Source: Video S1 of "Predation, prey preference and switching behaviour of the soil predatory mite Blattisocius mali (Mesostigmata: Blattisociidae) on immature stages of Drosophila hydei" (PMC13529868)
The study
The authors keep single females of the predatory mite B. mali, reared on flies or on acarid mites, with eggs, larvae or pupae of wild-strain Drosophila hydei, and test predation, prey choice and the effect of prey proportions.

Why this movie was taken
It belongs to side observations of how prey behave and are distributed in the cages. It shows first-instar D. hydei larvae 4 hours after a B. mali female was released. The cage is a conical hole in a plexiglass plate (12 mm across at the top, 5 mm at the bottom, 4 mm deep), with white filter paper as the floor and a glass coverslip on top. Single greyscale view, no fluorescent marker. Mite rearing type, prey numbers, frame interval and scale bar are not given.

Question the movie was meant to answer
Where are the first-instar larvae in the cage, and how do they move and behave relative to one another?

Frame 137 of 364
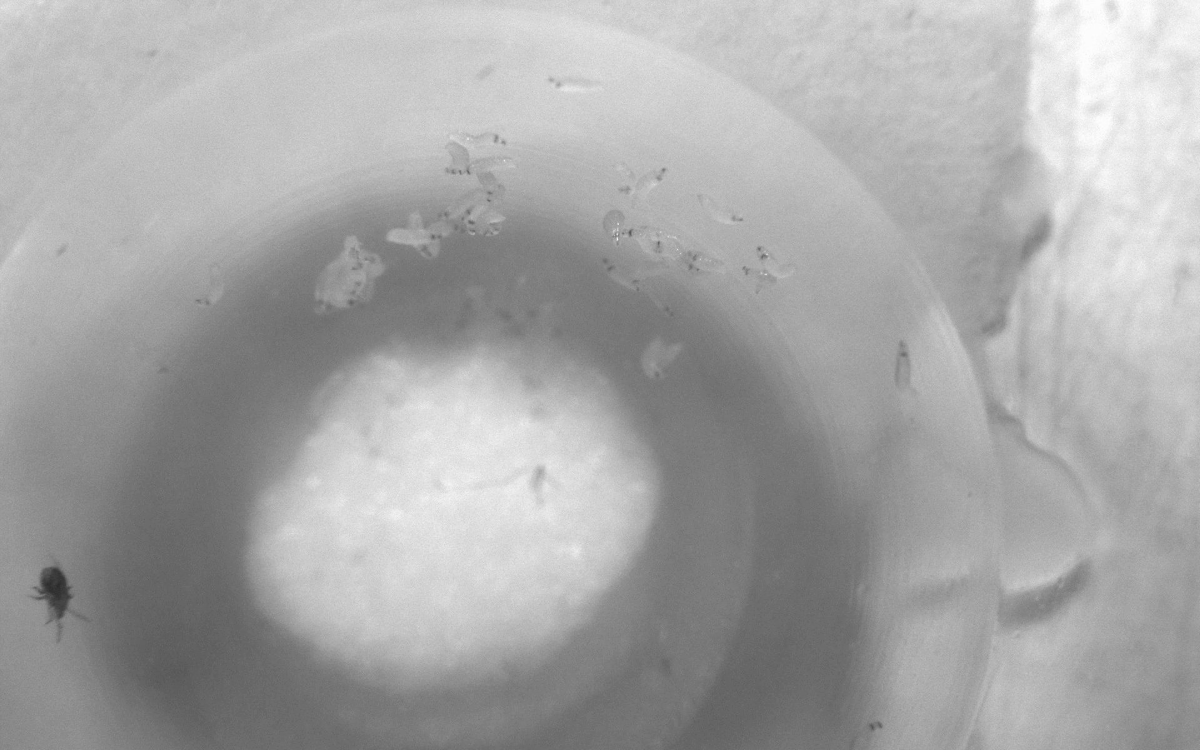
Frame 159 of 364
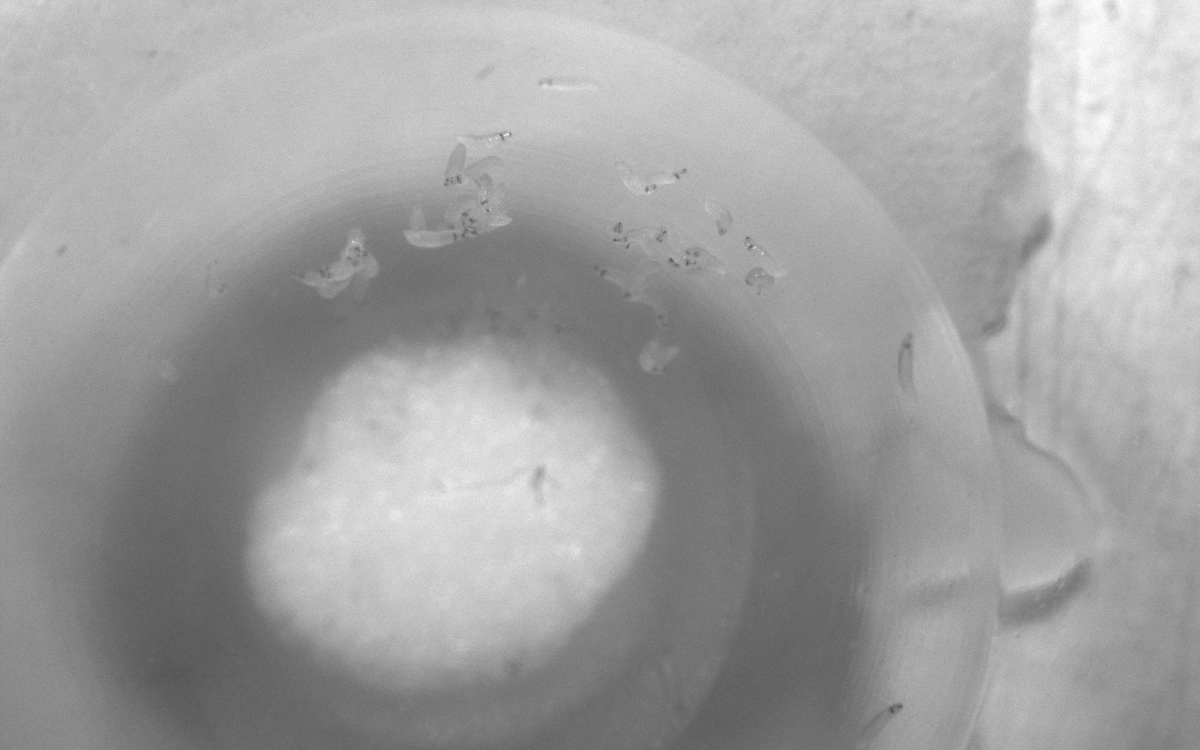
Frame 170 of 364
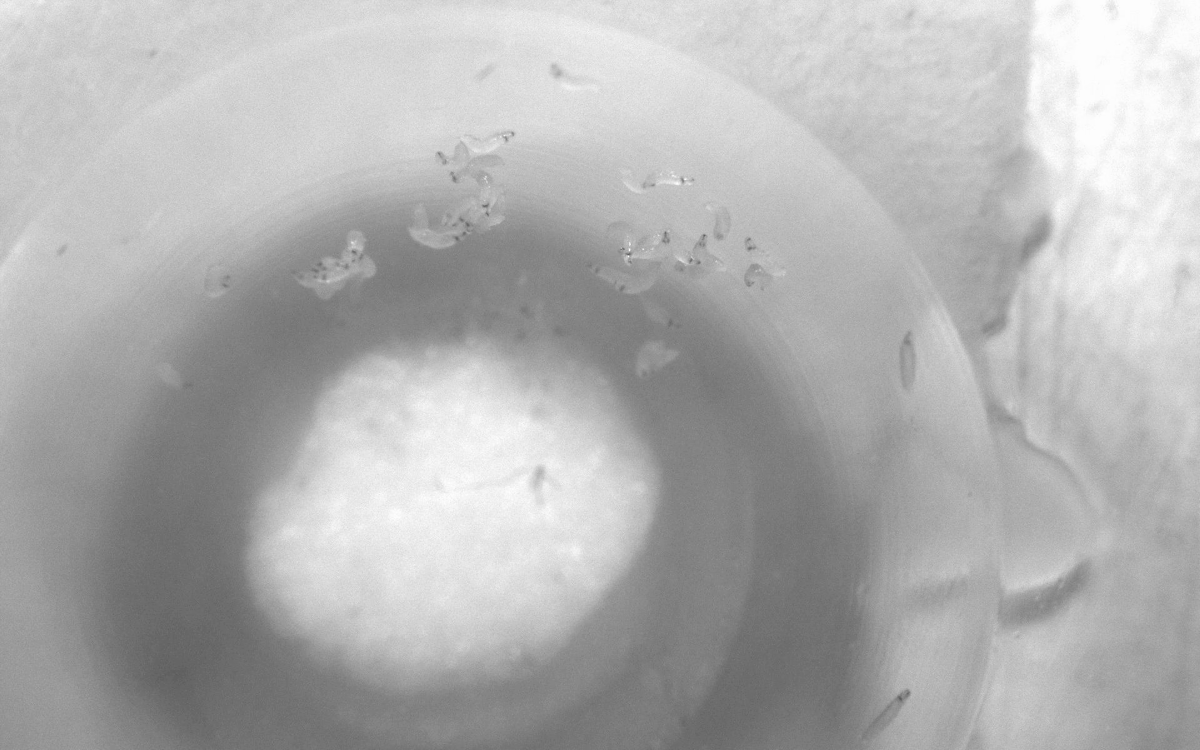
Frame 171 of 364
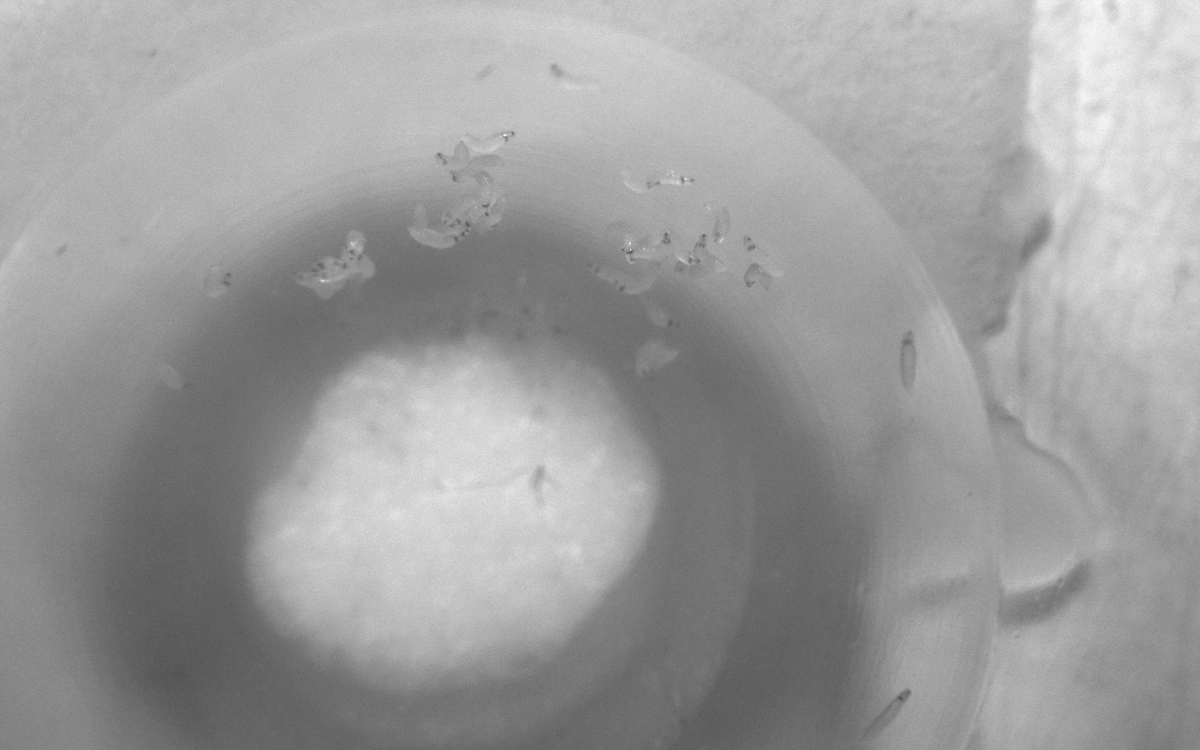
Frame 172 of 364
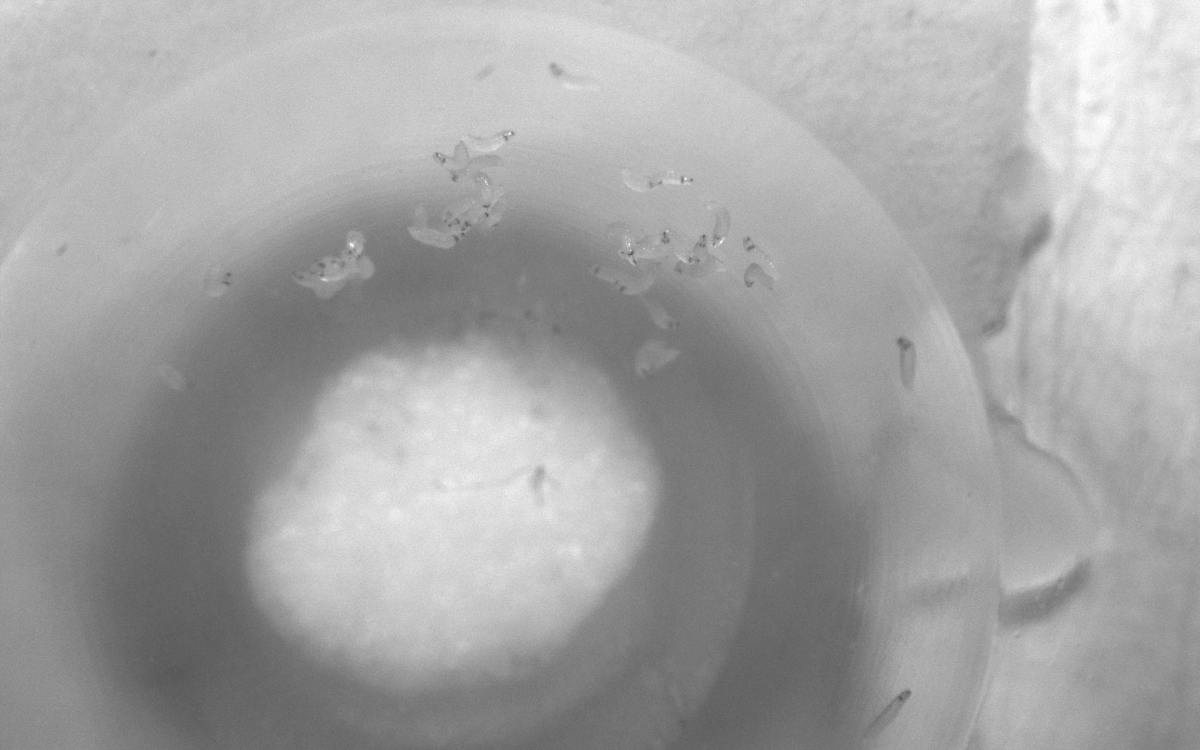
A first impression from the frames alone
Long stationary stay beside larvae near the end, with larval mouth ends reaching her forelegs, may be unresolved feeding or larval probing of the predator. This comes from the coarser pass recorded in the summary notes; the contact sheets here end at frame 172. It is the only long stop recorded beside prey, after passes in which she walked on. From above, a mite feeding under or behind a larva could look like one standing still. The reverse is also possible: larvae touch her and she stays inert, which would be unusual for prey contacting a predator. Slow feeding, resting while sated, and being held by a wet film all remain open.

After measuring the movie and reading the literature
Mite stops by larvae and grapples one
Near the end of a film meant to show larval clustering, a predatory mite touches a young fly larva at the edge of a cluster, stands beside it, and, after the larva turns and moves up to her, appears to grapple it by the head end until it is hidden by her body.

This is one event, with one mite and one larva. The clip cannot show piercing, death or feeding, and it does not resolve depth; every conclusion sits under that limit.

The first reader's stop is real. From frame 223 to 364 the mite stays within about a body length, moving under 5 px per frame in 126 of 142 intervals, against 4 of 128 measurable intervals before. Earlier she came close to larvae five times without a capture, including a brief slowing beside the same group at 98-101. She was also twice out of view.

The stay has a history. At 222-225 her forelegs lie over the head of the outermost larva of the group. She backs off and stands with her forelegs waving. The same larva, followed by eye, turns towards her at 245-248, meets a foreleg, and by 284 is clear of the cluster with its head near her. "Larval mouth ends reaching her forelegs" is therefore right for this one larva, but she had touched it first, so its turn need not be spontaneous probing.

She is not inert afterwards. At 285-290 a foreleg meets the head and she steps onto the fore-body. From 296 the head and her mouthparts overlap, forelegs lie along the larva, and it bends; by 341 it is out of sight under or behind her. Movement on her body rises from 2.5 to 8.3 at contact and 8.4 at the withdrawal, while bare wall and the neighbouring group stay flat.

I read this as a grapple, probably a capture, at about 75%. S3 shows the same posture with a first-instar larva, and the supplement describes attacks near the larval mouthparts with pulling and rotation. Several measurements do not help this reading. Her body does not grow. She is in different focus from the nearby cluster. The dark spot on her far side at the end, which I first took for the larva, is matched in darkness by legs in earlier frames; only its persistence, 17 of 18 frames, stands out. A larva crawling past her therefore remains possible.

The paper presents S1 as larval clustering, describes attacks as outside aggregations, and suggests that lively clusters may discourage hunting. A grapple beginning at a cluster's edge is thus a new case of a known behaviour. That such margins expose larvae to a waiting mite is only an idea from one event. It needs counts of touches, stops and captures near and away from clusters, and side-view filming.

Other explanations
1. Larva probes a standing predator and crawls past or under her (about 20%). FOR: the larva closes the gap at 245-284 and ends hidden by her. AGAINST: she had touched it first at 222-225, and she turns, steps on and lays forelegs along it. The inert-predator version fails on her motion.
2. Overlap at different depths with no contact (about 5%). FOR: focus difference. AGAINST: coordinated movement for about 50 frames.
3. Rest while sated for 231-284 only: not excluded; a wait looks the same. Does not explain 285 onward.
4. Stuck in a wet film: against it, she turns, steps and shifts by tens of px.
5. Frozen or repeated frames: excluded; no frame difference is near zero and neighbours keep moving.

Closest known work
Nearest: PMC13529868, the source (opened in part; supplement): same predator, prey stage and head-end attack with pulling. Left as new: one instance starting at the edge of an aggregation, with touch, withdrawal, standing and larval approach first.
PMC10531691 (opened by keyword passages): B. mali females eat first-instar D. hydei over 24 h, and a figure legend names feeding on such a larva; passages read do not describe the approach.
Not opened, listing only: PMC3557378 (counterattacking thrips prey), PMC10577651 (Drosophila larvae and mite cues at pupation), PMC9961106 (feeding on adult flies).

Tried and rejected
Far-flank dark spot as proof that the larva lies beneath her: control over the whole stop shows equally dark values from legs, so demoted to weak support. Body swelling: no trend, noisy. Larval sharpness as a depth test: inconsistent, confounded by leg overlap. Mite-aligned averaging: alignment failed at 263-283 and flank changes were a few grey levels. Fixed threshold tracking lost the mite after 220, replaced. Longest earlier slow run of 2 frames: artefact of the size filter, corrected. S2 as a resting control: too blurred. Elapsed time not given, since the frame interval is unknown.

